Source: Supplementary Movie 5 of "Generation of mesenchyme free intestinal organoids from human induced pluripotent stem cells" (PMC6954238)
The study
The authors differentiate human iPSCs into epithelial intestinal organoids in Matrigel and test whether these can be used to measure the function of CFTR, the chloride channel mutated in cystic fibrosis.

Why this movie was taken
It is one of six time lapses comparing control, ΔF508 and gene-corrected ΔF508 organoids, each with forskolin or DMSO. Forskolin raises cAMP, which activates CFTR. The printed label reads "RC204 forskolin". The supplement uses RC204 for uncorrected ΔF508 (its Movie 3) and RC204-corr for corrected cells (its Movie 5), so the genotype here is unsure. Organoids are about day 30 of differentiation; the methods give 5 µM forskolin. Single panel, grayscale, apparently transmitted light, no fluorescent marker. The printed clock (h:min:s) runs from 0:00:00 to 18:35:00, about 5 min per frame. Scale bar 250 µm.

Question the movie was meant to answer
Does the size or shape of the organoids change during forskolin treatment, and if so, which ones and when?

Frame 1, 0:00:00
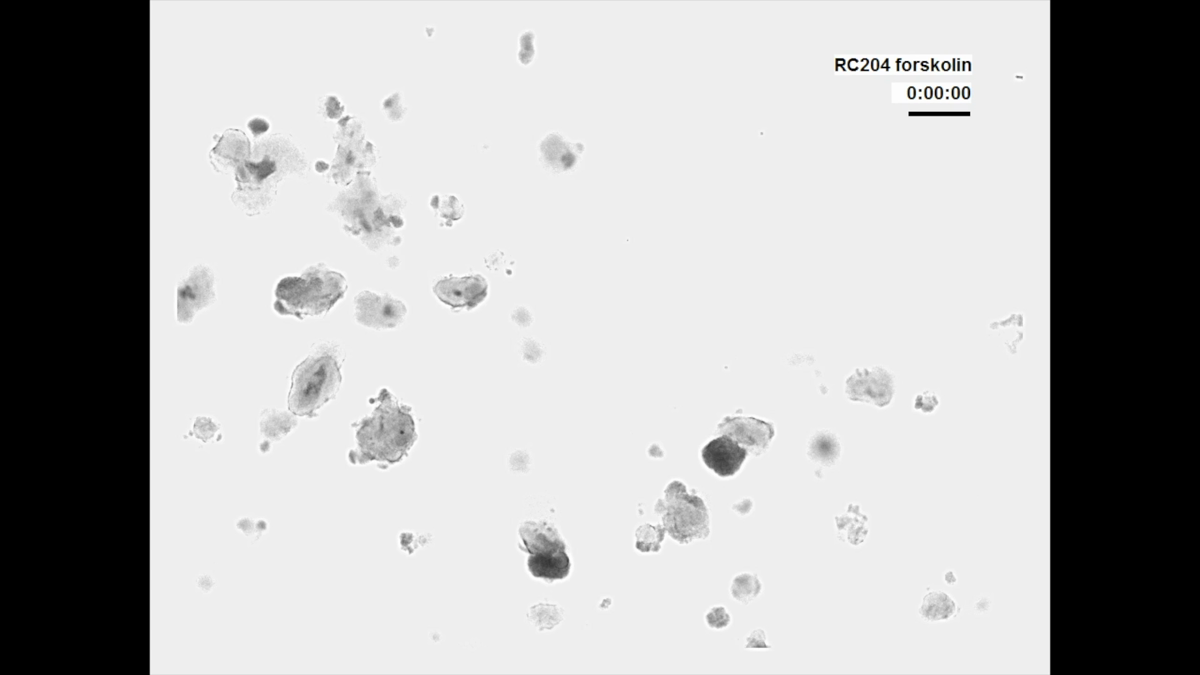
These organoids are closed sacs of iPSC-derived intestinal epithelium, grown in Matrigel without mesenchyme. In intestinal epithelium generally, the apical membrane faces the sealed lumen and carries CFTR, while basolateral NKCC1 loads the cells with chloride. Forskolin activates adenylyl cyclase, and the rising cAMP lets PKA phosphorylate CFTR and open it. Chloride leaves into the lumen, sodium follows between the cells, water follows by osmosis, and the trapped fluid stretches the wall. ΔF508 CFTR misfolds and mostly fails to reach the membrane, so uncorrected organoids should swell little and corrected ones clearly, as in other iPSC-derived intestinal organoids [PMC8699884]. The printed label lacks the "-corr" suffix and so points to uncorrected cells, against the caption.

At clock zero the population is mixed. Several organoids, some 200–300 µm long, have a pale interior inside a defined rim, so they probably already hold some luminal fluid. One elongated organoid has a thick, paler wall around a dark irregular core, probably a narrow lumen packed with shed cells and mucus. Others are lobed or carry buds, and a few are compact and nearly opaque, either solid or filled with debris, so they may have little lumen to inflate. Blurred organoids lie at other depths in the gel. This frame sets each organoid's baseline and cannot yet show secretion.

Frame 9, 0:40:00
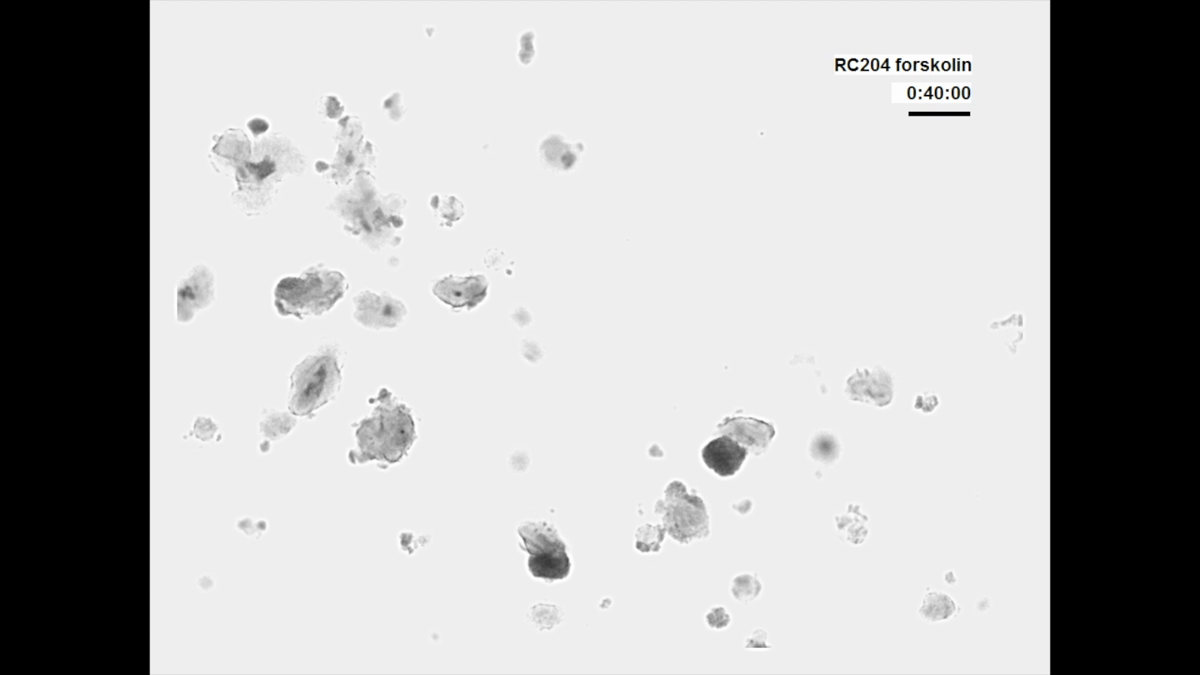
The organoids have not swollen in the first 40 minutes, so any fluid secreted into their lumens is too little to stretch the walls visibly. The elongated organoid with the dark core keeps its outline and wall thickness, and the compact, opaque ones are unchanged. A few thin-walled organoids look slightly more creased instead: the pale sac beside one opaque mass shows stronger streaks, and the upper wall of the oval organoid with a central dark spot looks a little flattened. Such folding would fit a slack wall under low luminal pressure, perhaps from slight fluid loss or cell contraction, but the change is small and a focus shift could add to it.

In primary intestinal organoids with working CFTR, forskolin swelling is often visible within an hour. Its absence here fits poorly functioning ΔF508 CFTR, but slow drug entry through Matrigel, leaky junctions or low CFTR expression could also explain it, so genotype stays open.

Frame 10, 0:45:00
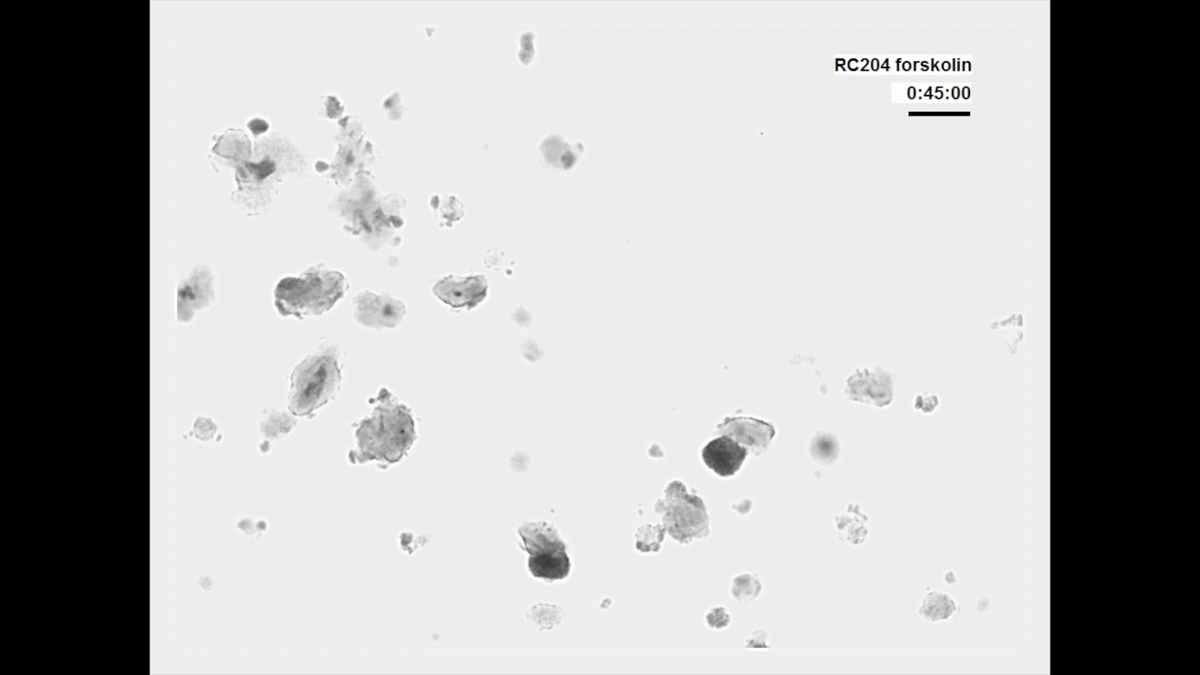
The organoids hold their volume over these five minutes, so secretion into the lumen and any leak or absorption out of it are either both small or close to balanced. The elongated organoid keeps its outline, wall thickness and dark core, and the lobed and opaque ones are equally steady. A sac about 200 µm across could still gain roughly 5% in volume without its rim moving detectably at this resolution, so slow filling is not excluded, but rapid swelling is.

The oval organoid with the dark spot keeps its slightly flattened upper wall, without deepening or rounding out. The slack suggested earlier is therefore not progressing over this interval, which gives no added support for continuing fluid loss or contraction. A wall with folds could also take up some fluid by unfolding before its outline grows, and no such smoothing is visible yet. The genotype remains open.

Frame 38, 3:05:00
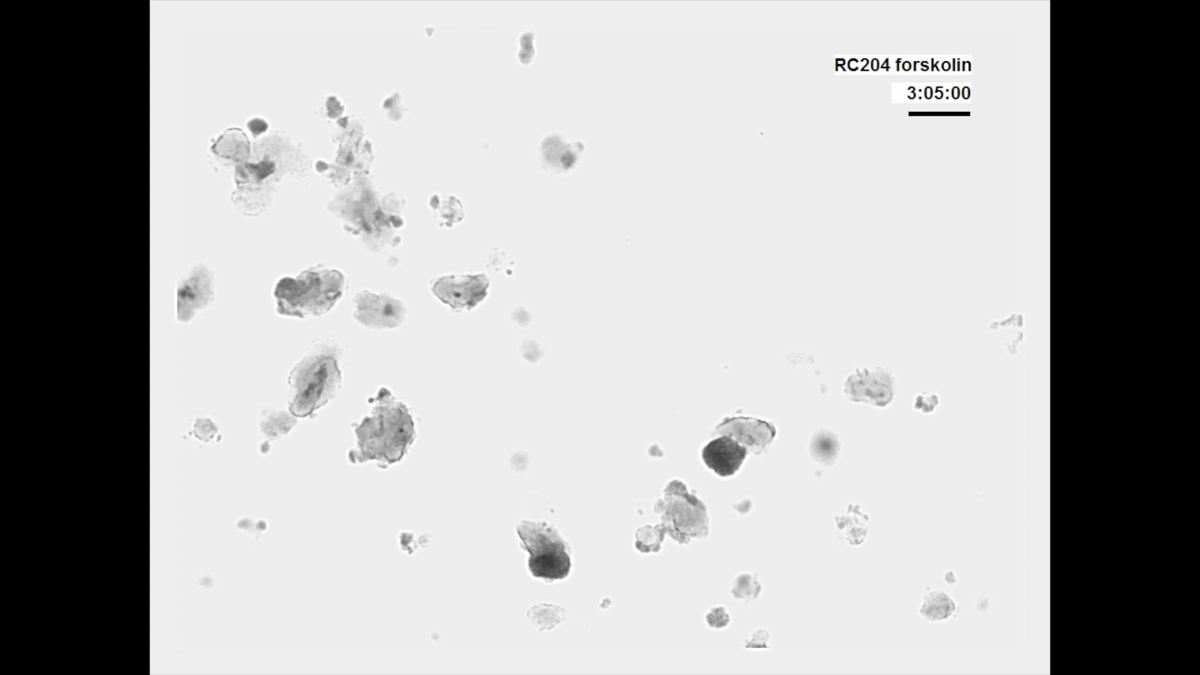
Several thin-walled organoids have begun to enlarge by three hours, slowly and without the rapid inflation that strong CFTR secretion into a sealed lumen gives. The oval organoid with the dark spot, its smoother neighbour and the pale organoid at the far right each cover about 4–5% more area than at clock zero, while the opaque masses, the large budded organoid and small debris do not. The difference argues against a general focus or scale change. A little luminal fluid could do this, but so could growth or flattening of the epithelium.

Some walls also round up. In the upper-left cluster, one lobe's rim becomes smoother, and a small pale, rounded lobe becomes distinct on the neighbouring cluster. The sac joined to the lower opaque mass loses much of its streaking and lengthens slightly, as expected if a folded wall were unfolding. The oval organoid instead keeps its dished upper wall, hardly deeper than at 0:45, while it widens from about 230 to 240 µm. Its dish is therefore not a sign of net fluid loss. The elongated organoid keeps its dark core. The enlargement is weak and uneven, and genotype stays unresolved.

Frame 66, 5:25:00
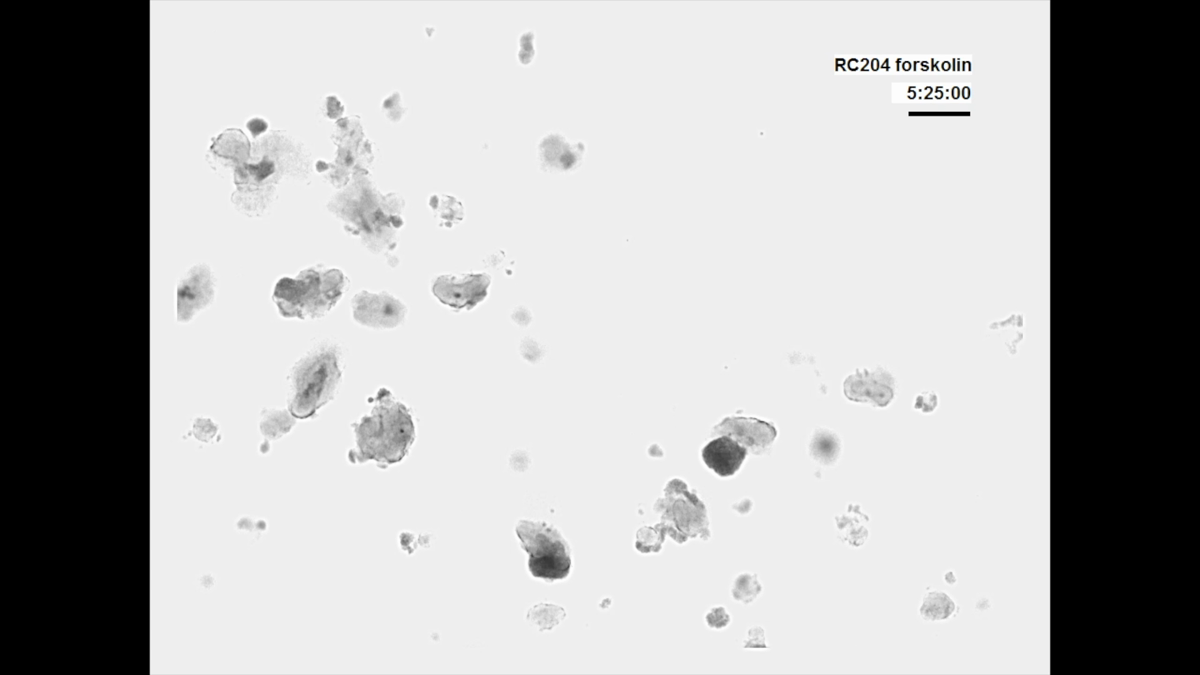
The thin-walled organoids go on enlarging slowly: the oval organoid, its smooth neighbour and the pale organoid at the far right are now about 8–10% larger in area than at the start, and the lobed organoid above the elongated one has begun to grow too, by about 3%. A gain of less than 2% an hour would fit weak net secretion, but epithelial growth or spreading could supply it as well, and nothing here reports fluid itself.

In the lobed organoid, the lobe away from its dense end becomes a rounder, better-defined sac. The pale sac on the lower opaque mass also has a smoother edge and reaches a little further from the mass. The oval organoid stays dished while it widens, and the far-right organoid shows a clearer bean-shaped rim, though a sharper focus contributes to that. An indented wall need not mean low or falling volume, because both organoids are gaining area. The elongated organoid keeps its dark core, although its rim blurs, and the opaque masses do not grow. Lumen structure therefore seems to matter to which organoids enlarge, and the genotype remains unresolved.

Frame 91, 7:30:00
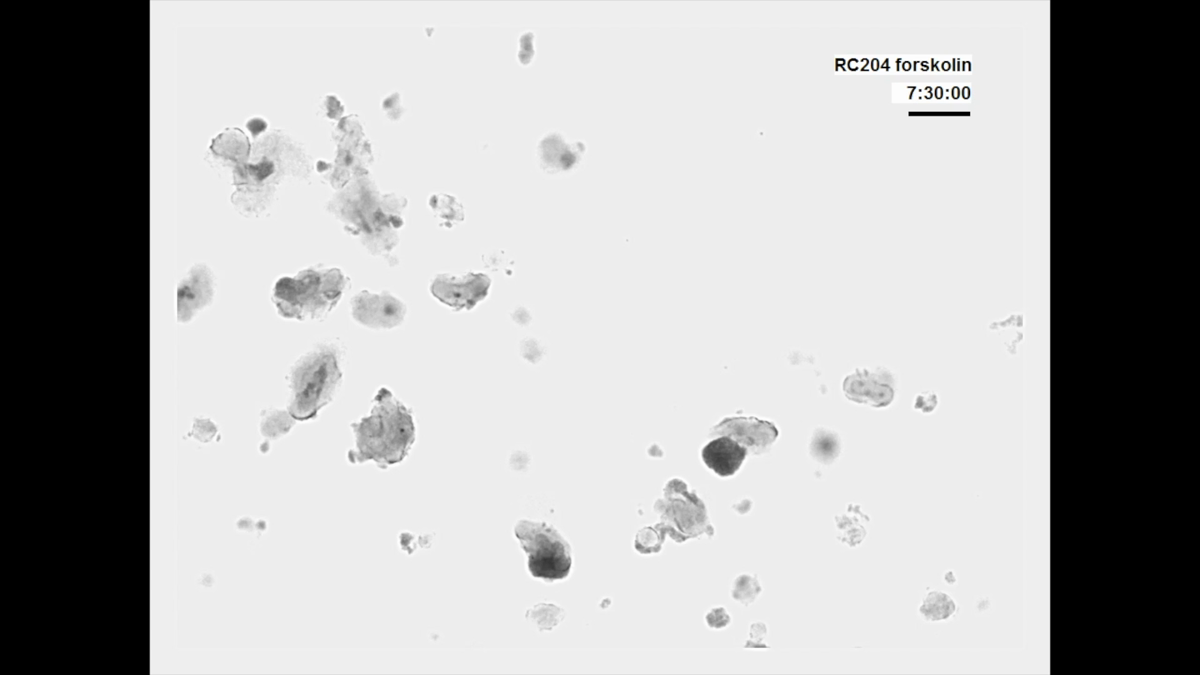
Enlargement continues across most thin-walled organoids at seven and a half hours, still gradual and without a sudden phase. The oval organoid, its neighbour and the far-right organoid are about 11–14% larger in area than at clock zero, and the lobed organoid above the elongated one has doubled its gain to about 6%. Its rounded lobe stays well defined above a crease that was already present at three hours, so there is no sign of that lobe emptying. Steady filling against a compliant gel, or steady growth of the epithelium, would both give such a course.

The small cyst on the edge of the folded organoid, a pale-centred ring from the start, also expands, from about 7% to 13% above its first area. A ring with a clear centre is the simplest sign here of an open lumen, so its expansion may include fluid. The larger folded part beside it looks more creased and gains only a few per cent, while the oval organoid stays dished. On the large budded organoid a small satellite body draws up against the upper bud and the neck tapers, probably through cell rearrangement. The opaque masses hold their size. Genotype remains unresolved.

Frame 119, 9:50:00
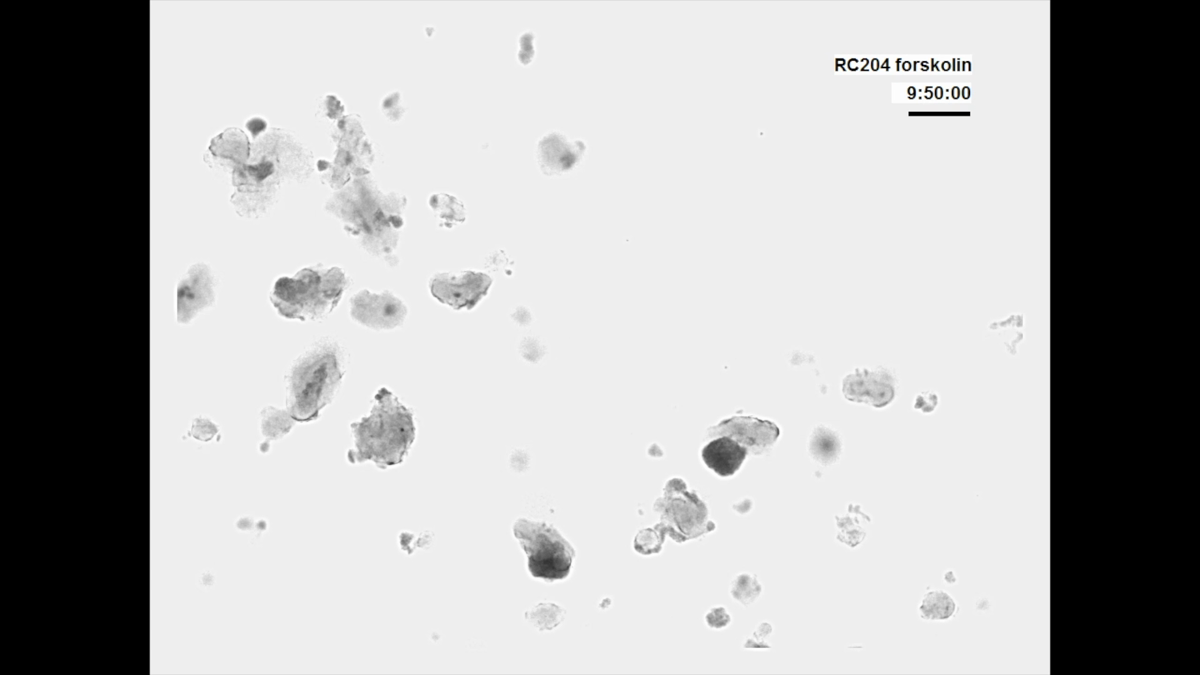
The thin-walled organoids keep enlarging together at nearly ten hours. The oval organoid, its smooth neighbour and the far-right organoid are 15–17% larger in area than at the start, and the lobed organoid and the pale sac's pair about 9%, with no reversal along the way. Sustained, slow gain is what weak secretion would produce in lumens that still hold fluid, and equally what proliferation or spreading of the wall would produce.

The oval organoid keeps its dished upper wall almost unchanged while it widens from about 250 to 260 µm. The dish is thus carried along with growth, and is not being pushed out by luminal pressure. The rounded lobe in the upper-left cluster keeps its domed outline and its outer tip edges outward, so its earlier rounding has been sustained.

The elongated organoid becomes broader and its margin more diffuse; part of that is probably a focus change as its wall thickens or tilts out of plane. The small ring-shaped cyst expands further, to about 18% above its first area. The dense mass beside the right-hand pale sac keeps its size, as does small debris. Genotype remains unresolved.

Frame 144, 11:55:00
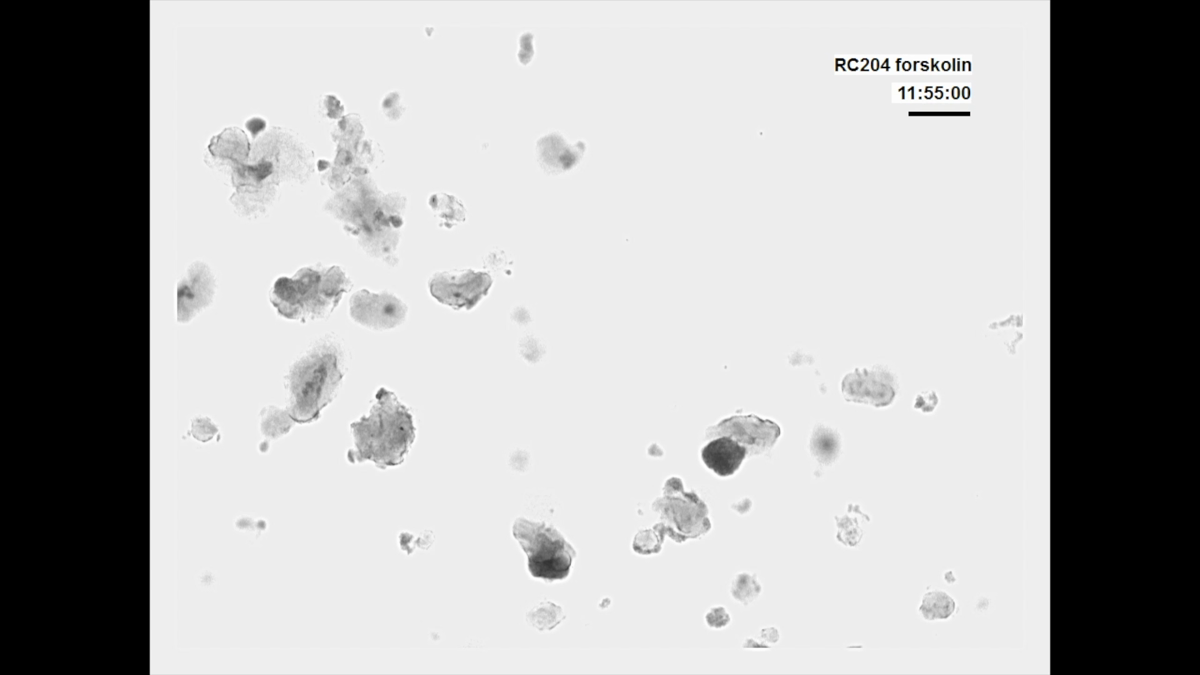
The slow enlargement is shared by most thin-walled organoids at nearly twelve hours, so compartments are gaining in parallel and not at each other's expense. The oval organoid has passed 20% above its starting area, its smooth neighbour and the far-right organoid are near 20%, and the lobed organoid and both sac-bearing pairs are at about 12–13%.

The small cyst on the folded organoid keeps its pale centre and its ring-like wall while reaching about 22% above its first area, so its lumen persists and probably widens. On the larger folded part beside it, a small knob that stood out at the margin flattens back against the wall, and the outline becomes more angular, as cell rearrangement would produce. The oval organoid stays dished along its upper wall while it widens.

The opaque mass with a pale extension shows a lighter, rounded patch in its dense end, which has been paling since about five hours while the mass keeps its outline there. Debris may be thinning or a small lumen clearing. The elongated organoid continues to broaden with a more diffuse rim. Slow parallel gain does not separate secretion from growth, and genotype remains unresolved.

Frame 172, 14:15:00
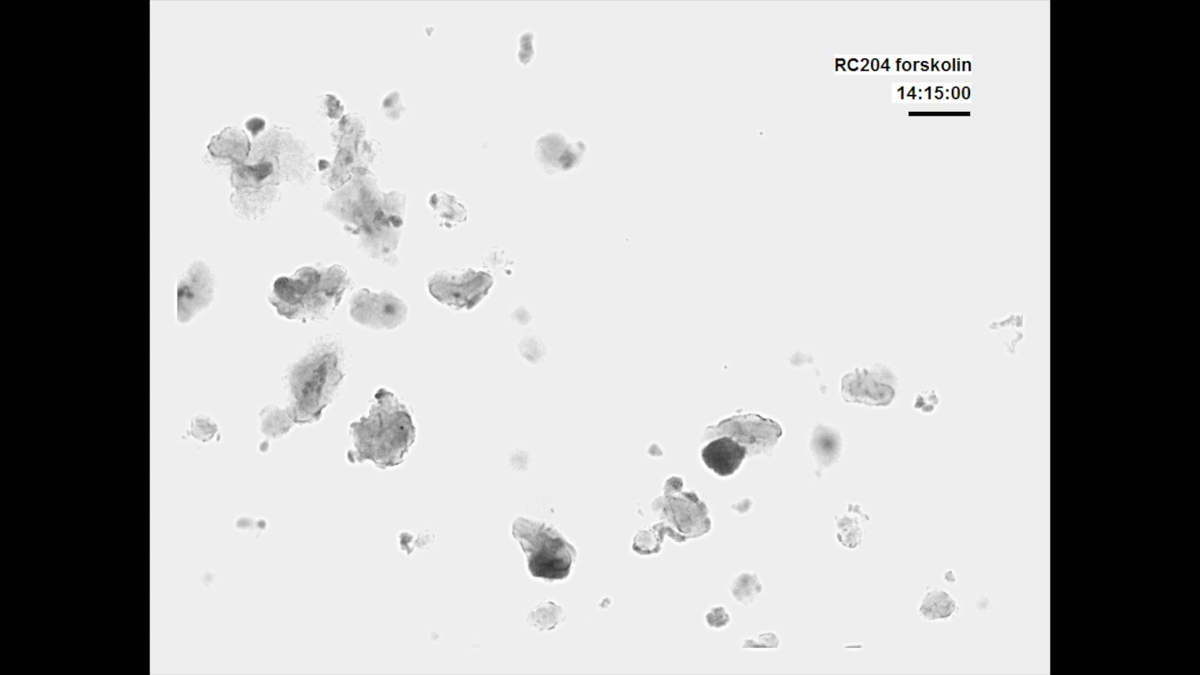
The thin-walled organoids still gain area after more than fourteen hours, with no plateau: the oval organoid is about 27% above its start, its smooth neighbour and the far-right organoid 22–25%, and the lobed organoid and both sac-bearing pairs about 17%. An unbroken rise this late fits a slow process such as epithelial growth, or secretion only slightly faster than leak and absorption.

The oval organoid widens from about 262 to 271 µm while its upper wall stays dished, no deeper than before, so it is not losing volume on this evidence. The lobed organoid shows a rounder lobe away from its dense end and its outline grows by about 4–5% over these two hours, although its lower margin is ragged.

The small cyst on the folded organoid keeps its pale centre and hardly changes in size, the first sign that its growth is slowing. The lighter patch in the opaque mass stays pale and spreads a little, which supports material clearing or a lumen opening there. The elongated organoid broadens further and its smooth lower rim becomes square and broken, so its wall is being reshaped or is tilting out of focus. Genotype remains unresolved.

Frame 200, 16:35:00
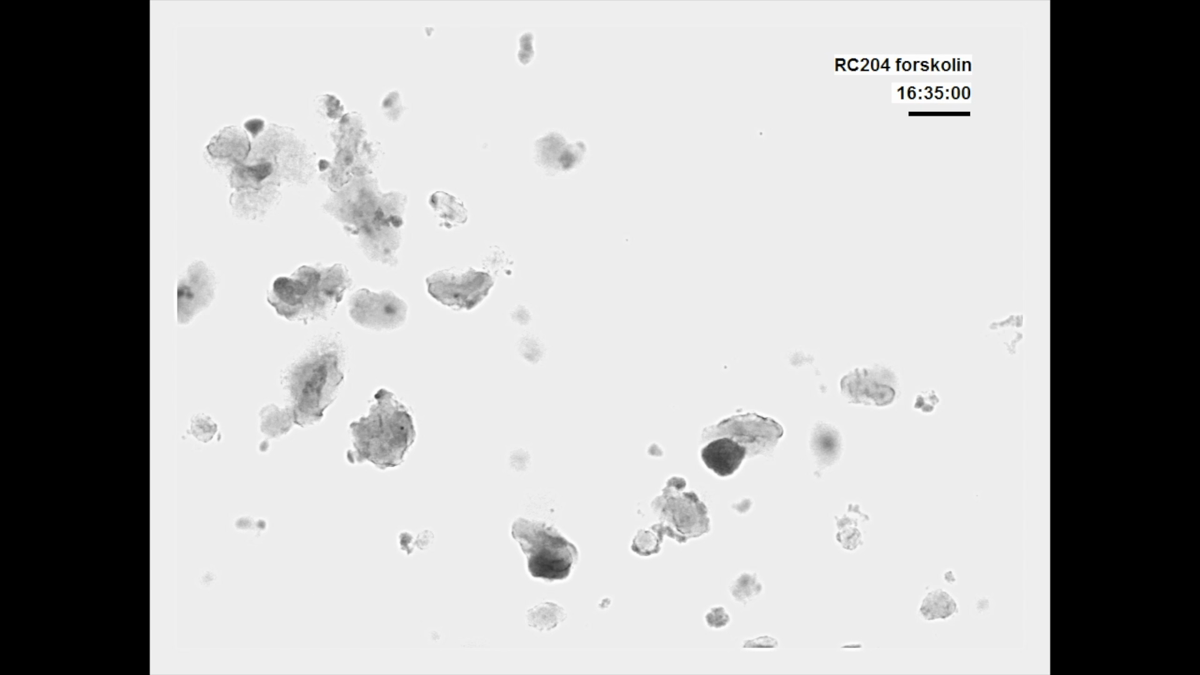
Most thin-walled organoids gain a few more per cent in area between fourteen and sixteen and a half hours, so growth or net filling is still going on at about the same slow rate. The lobed organoid and the pairs with pale sacs each add about 3–4%, the oval organoid about 5%, and the smooth neighbour and far-right organoid about 2%. The interval is small, but it lies on a trend that runs through the whole recording so far.

The oval, crescent-shaped organoid changes most: its left end tapers outward to a point while its upper wall stays dished. Its width passes 280 µm, so it is lengthening along its long axis. Growth or cell rearrangement explains a pointed end more easily than luminal pressure, which should round it.

The small cyst on the folded organoid stays pale-centred and gains only slightly. The loose cluster at the lower right now has a more compact, ring-like part, as if cells were closing around a small lumen. The elongated organoid keeps broadening, while the dense mass of the right-hand pair does not grow. Very late onset of swelling is not seen; the gain is continuous. Genotype remains unresolved.

